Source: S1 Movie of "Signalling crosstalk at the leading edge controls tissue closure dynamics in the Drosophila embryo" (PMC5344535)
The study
In dorsal closure, two lateral epidermal sheets move over a dorsal area covered by the amnioserosa and fuse at the dorsal midline. The row of epidermal cells at the front of each sheet is called the leading edge. The authors study JNK target genes expressed in the leading edge and test how segmentation and HOX genes, which give positional identity along the anterior-posterior axis, bear on their expression and on closure.

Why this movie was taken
To compare closure live with and without the HOX gene Abd-B, normally expressed most strongly in segment A8 and declining towards A6. Left: arm-GFP control embryo. Right: homozygous Abd-B(D18) mutant embryo carrying arm-GFP. The single grey channel is Armadillo (beta-catenin) tagged with GFP, which outlines cells. Embryos were selected at stage 13 (onset of closure), glued ventral side down and imaged by confocal as Z-stacks. One frame every 20 min, 9 frames. No scale, clock or axis labels are printed.

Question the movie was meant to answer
How does dorsal closure proceed over time in an embryo lacking Abd-B, compared with a control?

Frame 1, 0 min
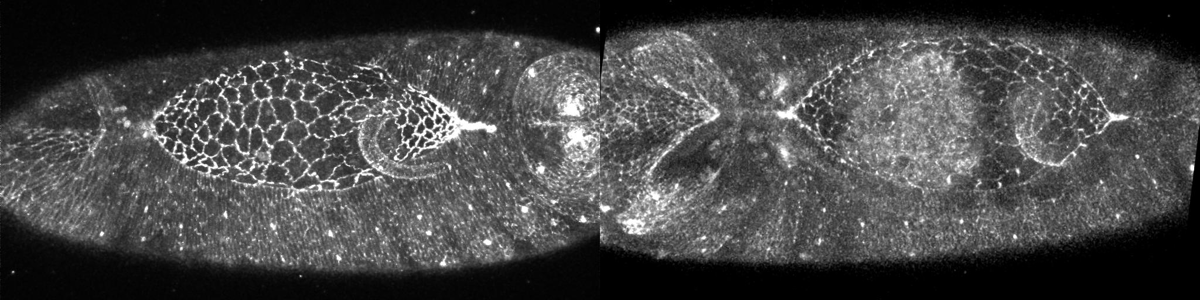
Dorsal closure seals a natural gap in the embryo's back. Large, flat amnioserosa cells cover the gap while two epidermal sheets advance from the flanks. In other studies, amnioserosa cells pull by apical contraction, leading-edge cells tighten an actomyosin cable under JNK and Dpp signalling, and filopodia match opposing segments as the sheets zip together from the two corners (canthi). Armadillo-GFP sits at adherens junctions, linking E-cadherin to actin through alpha-catenin, so it outlines the cells carrying these forces.

Abd-B gives posterior abdominal segments their identity, so its loss tests whether that identity tunes closure, with the posterior canthus the likeliest place for a difference.

Both embryos are already closing: each amnioserosa is an eye-shaped field with formed canthi, flanked by dorsoventrally elongated epidermal cells. In the control, amnioserosa cells are smaller near the posterior canthus, suggesting stronger contraction there, and a short bright line beyond it is probably newly joined epidermis. The control's tail carries paired bright whorls, probably posterior spiracles, which Abd-B induces in A8 (PMC4521708); the mutant shows none, though its tail is cropped. Haze over the mutant amnioserosa is probably underlying yolk or gut. The openings are almost equally long, but the mutant's is about a fifth wider and its posterior seam shorter, so it may be at a slightly earlier stage of closure; later differences must be weighed against that.

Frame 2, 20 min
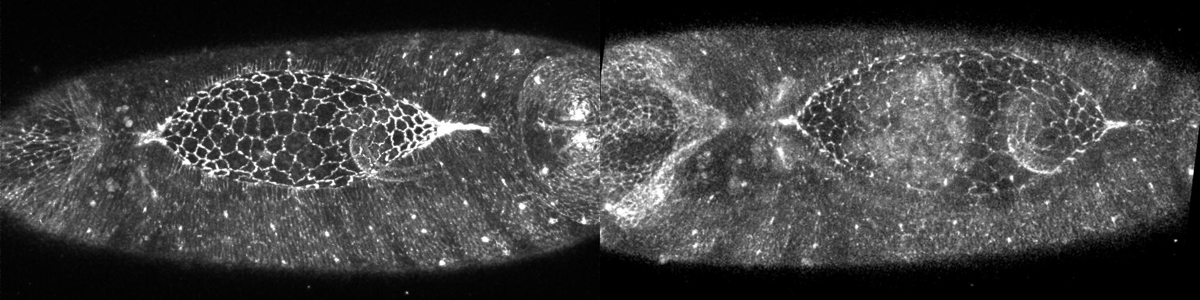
The control closes faster over this interval, mostly by zipping from its posterior canthus. That corner advances toward the head, shortening the amnioserosa by roughly a tenth, while the anterior canthus barely moves. A tapering Armadillo-rich seam trails behind it, as expected where opposing leading edges meet and build new junctions. The opening also narrows and its amnioserosa cells look smaller and more tightly outlined, consistent with apical contraction pulling the flanks inward. Epidermal cell borders now fan out from the leading edge, suggesting that these cells are stretched toward the midline.

The Abd-B mutant narrows slightly, but neither canthus advances clearly and only a short seam lies behind the posterior one. Slower posterior zipping would fit a need for Abd-B, yet a small difference in starting stage could do the same. The fold behind its head has broadened and brightened, probably early head involution, though a shift in focus could contribute.

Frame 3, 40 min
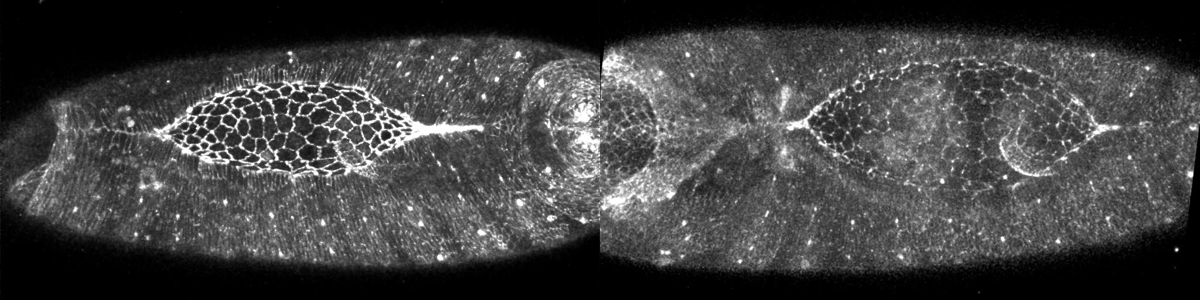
The control keeps zipping mainly from its posterior canthus. That corner again moves toward the head, lengthening the Armadillo-rich seam behind it, while the flanks draw closer by about a fifth. The remaining amnioserosa cells have smaller apical outlines and stronger junctional signal, consistent with continued contraction and junctions crowding together as the area shrinks.

The Abd-B mutant is now closing visibly, with its opening slightly narrower and shorter, but its posterior seam stays short and its amnioserosa remains clearly larger. The widening gap fits less effective posterior zipping without Abd-B, although one embryo per genotype cannot rule out a difference in starting stage.

Both heads change more quickly. In the mutant, a rounded Armadillo-rich rim slides forward and leaves less head tissue exposed, while the V-shaped border from which it set out stays behind it, just ahead of the opening. A similar rim advances in the control. This strengthens the head-involution reading: the rim is probably the front of the dorsal fold sliding over the head, and the V a deeper border that it leaves covered. Its progress in the mutant argues against a general developmental arrest, as expected if Abd-B acts posteriorly.

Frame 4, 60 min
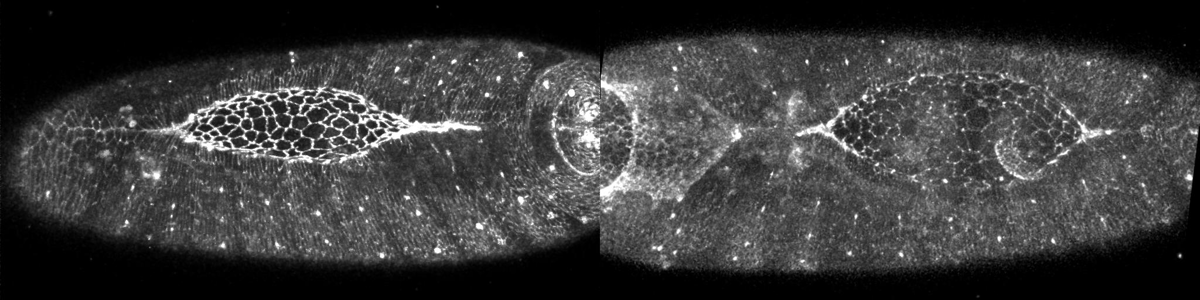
Zipping now works from both ends in each embryo. In the control, the anterior canthus catches up and moves farther than the posterior one, while the flanks close in by roughly a fifth. Amnioserosa cells become smaller and more strongly outlined, as expected if apical contraction continues.

The Abd-B mutant speeds up. Both canthi move inward, in opposite directions, so this is closure rather than drift, and the opening shortens at least as much as the control's. Its posterior canthus is therefore not blocked, which weakens the earlier reading of poor posterior zipping and makes a delay or later start more plausible. It is still clearly behind, with a larger amnioserosa and short seam.

Head involution also continues. The control's dorsal rim has passed out of view at the head tip, leaving epidermis there, while the mutant's has sharpened into a bright arc farther forward, probably a folded, tensed edge. At the control's tail, a smooth ring now surrounds the presumed spiracles, probably A8 epidermis reshaping around them.

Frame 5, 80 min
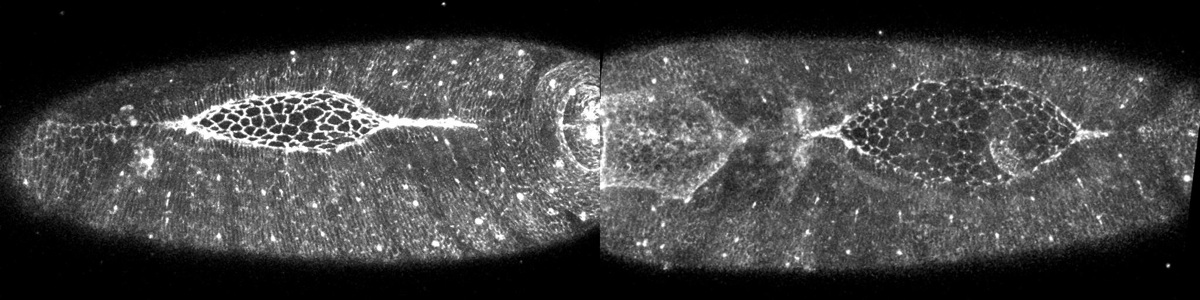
The control pulls ahead again. Its posterior canthus moves headward about twice as far as the anterior one, and the opening shortens and narrows by roughly a sixth. Its amnioserosa cells now have small, crowded outlines, consistent with contraction and zipping working together.

The Abd-B mutant closes more slowly, and mainly from the front: its anterior canthus advances while the posterior one barely moves and trails only a short seam. This partly revives the idea that posterior zipping is weak, since a simple delay would not obviously reverse the balance between the ends. However, the posterior end did move last interval, so one slow step is not decisive.

Head involution continues in the mutant, whose bright rim has slid forward to the edge of view, covering head tissue exposed before. At the control's tail, the ring around the presumed spiracles resolves into a row of cells between two Armadillo-rich borders, and the spiracles sit slightly closer together, suggesting that A8 epidermis is still reshaping there.

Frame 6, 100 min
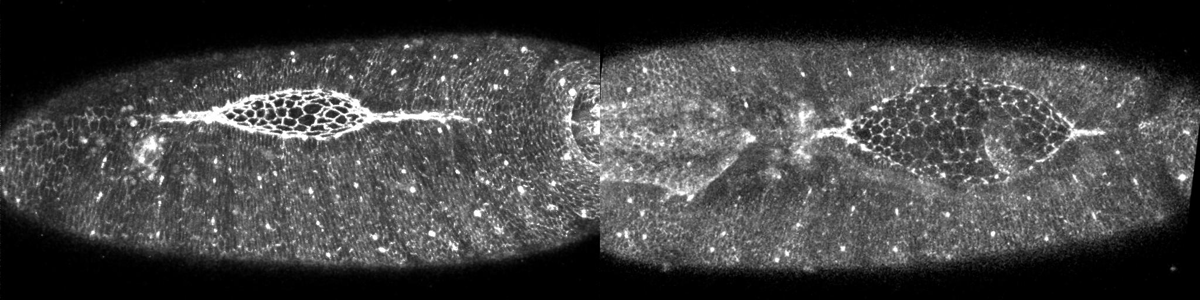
The control accelerates, and its zipping now comes mainly from the front. Its anterior canthus moves tailward more than twice as far as the posterior one moves headward, lengthening the anterior seam. The opening shortens by about a fifth and narrows by about a sixth. Amnioserosa cells bordering the epidermis have become thin slivers along the leading edge, while central ones stay more polygonal. The edge cells are probably being squeezed by the incoming sheets, and may be starting to tuck beneath them.

The Abd-B mutant barely closes. Its opening shortens only slightly, and its posterior seam and canthus shift headward together, so much of that shift could be drift. The slowdown now affects both ends. Because the control's dominant end has also switched, the mutant's imbalance at 80 min is weaker evidence for a specifically posterior zipping defect than I suggested. Its amnioserosa remains intact with continuous junctions, so closure looks slow rather than failed.

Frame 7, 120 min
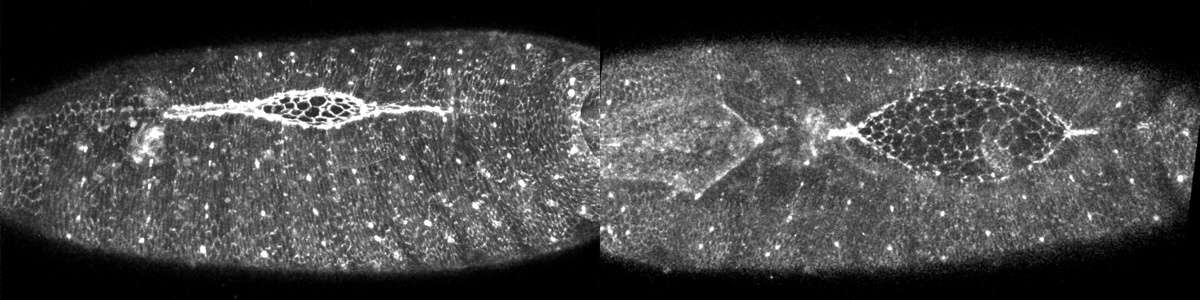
The control is nearing the end of closure, still zipping mainly from the front. Its anterior canthus moves clearly tailward while the posterior one barely shifts, and the opening shortens and narrows by about a quarter each. Fewer amnioserosa cells remain exposed, consistent with continued contraction and edge cells passing beneath the epidermis. The anterior seam keeps two parallel Armadillo-rich borders, so the opposing leading-edge rows are probably aligned there but not yet remodelled into ordinary epidermis. The presumed spiracles and their ring move to the edge of view, probably as the tail reshapes, though slight rolling could contribute.

The Abd-B mutant progresses only modestly: its opening shortens by just under a tenth, again mostly from the front, its flanks barely approach, and both seams stay short. Its sustained slowness across both ends makes a later start alone less convincing, and argues against a purely posterior zipping fault. The amnioserosa remains intact. At the head, morphogenesis stays brisk: surface epidermis slides forward while the V-shaped border moves tailward. Opposite movement at different places or depths fits involution, with skin advancing over head tissue that moves inward, and the V may mark the dorsal pouch forming beneath.

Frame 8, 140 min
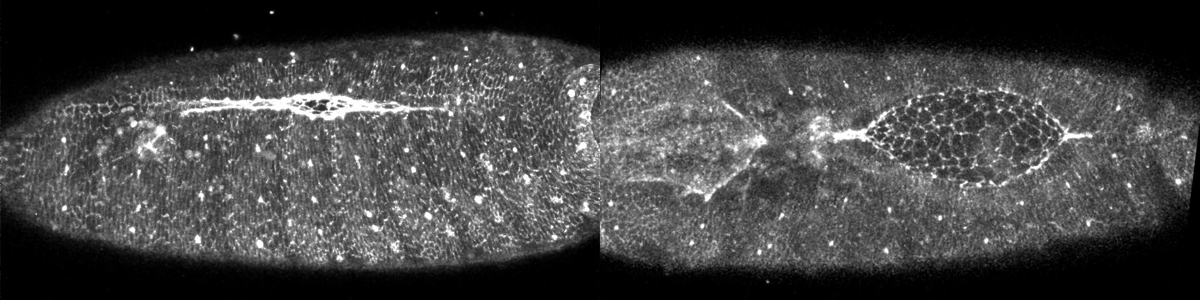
Closure in the control is almost complete. Its opening loses about half of its remaining length and narrows to a slit, again with more advance from the anterior canthus. Only a few small, strongly outlined amnioserosa cells remain exposed, the rest having probably contracted further and passed beneath the epidermis. Strong Armadillo borders are fading from both outer ends of the seam, where the flanks joined first, suggesting that these leading-edge cells are relaxing toward ordinary epidermal junctions. Meanwhile, the head epidermis slides forward, carrying its bright spots and larger polygonal cells toward the head tip, probably as part of head involution. Its dorsal shift is shared with the trunk flank, so slight rolling of the embryo may contribute.

The Abd-B mutant still closes slowly. Both canthi edge inward, shortening the opening by about a twentieth, but its width hardly changes. The amnioserosa stays a continuous sheet of broad cells, so flank advance is weak as well as zipping. Surface epidermis beside its head keeps sliding forward, so movement is not failing everywhere. Intact tissue and moving canthi favour slow closure over tearing or complete arrest, with unequal starting stage still possible.

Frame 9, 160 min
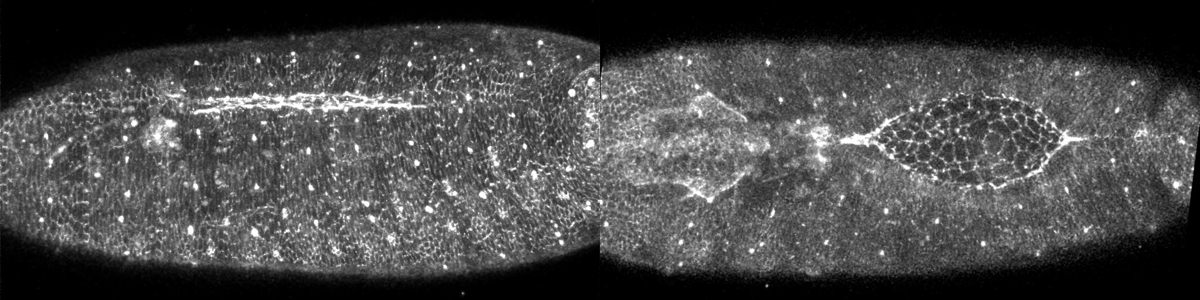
The control completes dorsal closure. Its flanks meet along the last slit and no amnioserosa cells remain exposed; the final few have probably passed inside, where in other studies they die. The newly joined leading edges still form closely parallel, Armadillo-rich borders, but this strong signal shortens from both ends, so the older seam is probably relaxing into ordinary epidermis first. Head epidermis keeps moving forward and dorsally, showing that morphogenesis continues after the gap shuts.

The Abd-B mutant remains open. Its canthi edge inward, mainly the anterior one, but its width hardly changes. Its central amnioserosa cells are still about as broad as they were at 40 min, so apical contraction looks weak and much of the lost area probably reflects cells leaving the surface near the edges. The V behind its head loses its sharp tip, perhaps as that fold deepens.

A later start alone explains this poorly. The mutant's opening had shrunk to the control's starting area by about 40 min, and in the 120 min since then it has lost only about half of that area, whereas the control lost nearly nine-tenths in its first 120 min. Abd-B loss may weaken leading-edge or amnioserosa forces beyond the tail, but junctional outlines cannot show which, and one embryo cannot exclude poor health or reveal whether closure would eventually finish.

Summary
Dorsal closure combines amnioserosa contraction, flank advance and zipping at the two canthi. Armadillo-GFP reports only the junctions carrying these forces, so the motors are inferred.

In the control, the opening shortened mainly from its posterior canthus at first (0-40 min). The anterior canthus led at 60 min and again from 100 min onward. Amnioserosa cells became small and strongly outlined, consistent with apical contraction: central cells lost more than half their apical area by 80 min. By 120 min, two Armadillo-rich leading edges ran side by side along the seam. A slit remained at 140 min, and the flanks had met by 160 min, leaving no amnioserosa exposed.

The Abd-B mutant also closed from both ends, but slowly. Progress was clearest around 60 min and weaker afterwards. By 160 min its opening had lost only about 40% of its length and of its width. The amnioserosa stayed intact, and its central cells showed little clear shrinkage after 40 min. Head involution probably progressed in both embryos; in the mutant, surface epidermis kept sliding headward while the opening barely closed.

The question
Without Abd-B, closure started and continued but was much slower, and was still incomplete at 160 min, when the control had closed. The 0, 80 and 160 min frames show this best. The mutant began with an opening about as long but roughly a fifth wider, so it may have started a little earlier in closure. A late start alone fits poorly: its area matched the control's starting area at about 40 min, yet it lost only about half of that in the next 120 min, against nearly nine-tenths in the control. Control embryos in other work speed up late in closure (PMC9553006), as this one did, whereas the mutant slowed after 60 min. Both canthi and both flanks lagged, so the slowness was not confined to the posterior end.

The movie answers partly. It describes the slower course clearly, but one embryo per genotype cannot establish cause, exclude poor health, or show whether the mutant eventually closes.

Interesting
A curved structure beneath the posterior amnioserosa, probably gut, is strong in both embryos at 0 min. It has gone from view in the control by 80 min but stays visible in the mutant until about 120 min. Internal development may also be slower, or the open window may simply expose it longer. Confidence is low; a gut marker and independent staging across many embryos would test this.

The control's leading canthus switches from posterior to anterior. Local forces or segment matching may change as closure proceeds. The movement is clear, but whether it is typical is unknown; tracking both canthi in several embryos, with laser cuts at each, would test it.

The control's leading edge becomes a thick Armadillo-rich border by 80-120 min, while the mutant's flanks stay thin and broken, although its canthi are bright. When the openings are equally long (control 80 min, mutant 160 min), the edge is about twice as bright as nearby epidermis in the control but only about 1.4 times in the mutant. This could mean weaker junction or cable assembly, or less crowding, because the mutant's opening is still wider. Confidence is low because imaging may differ; compare myosin and E-cadherin at matched opening sizes, measure recoil after ablation, and restore Abd-B in the epidermis.

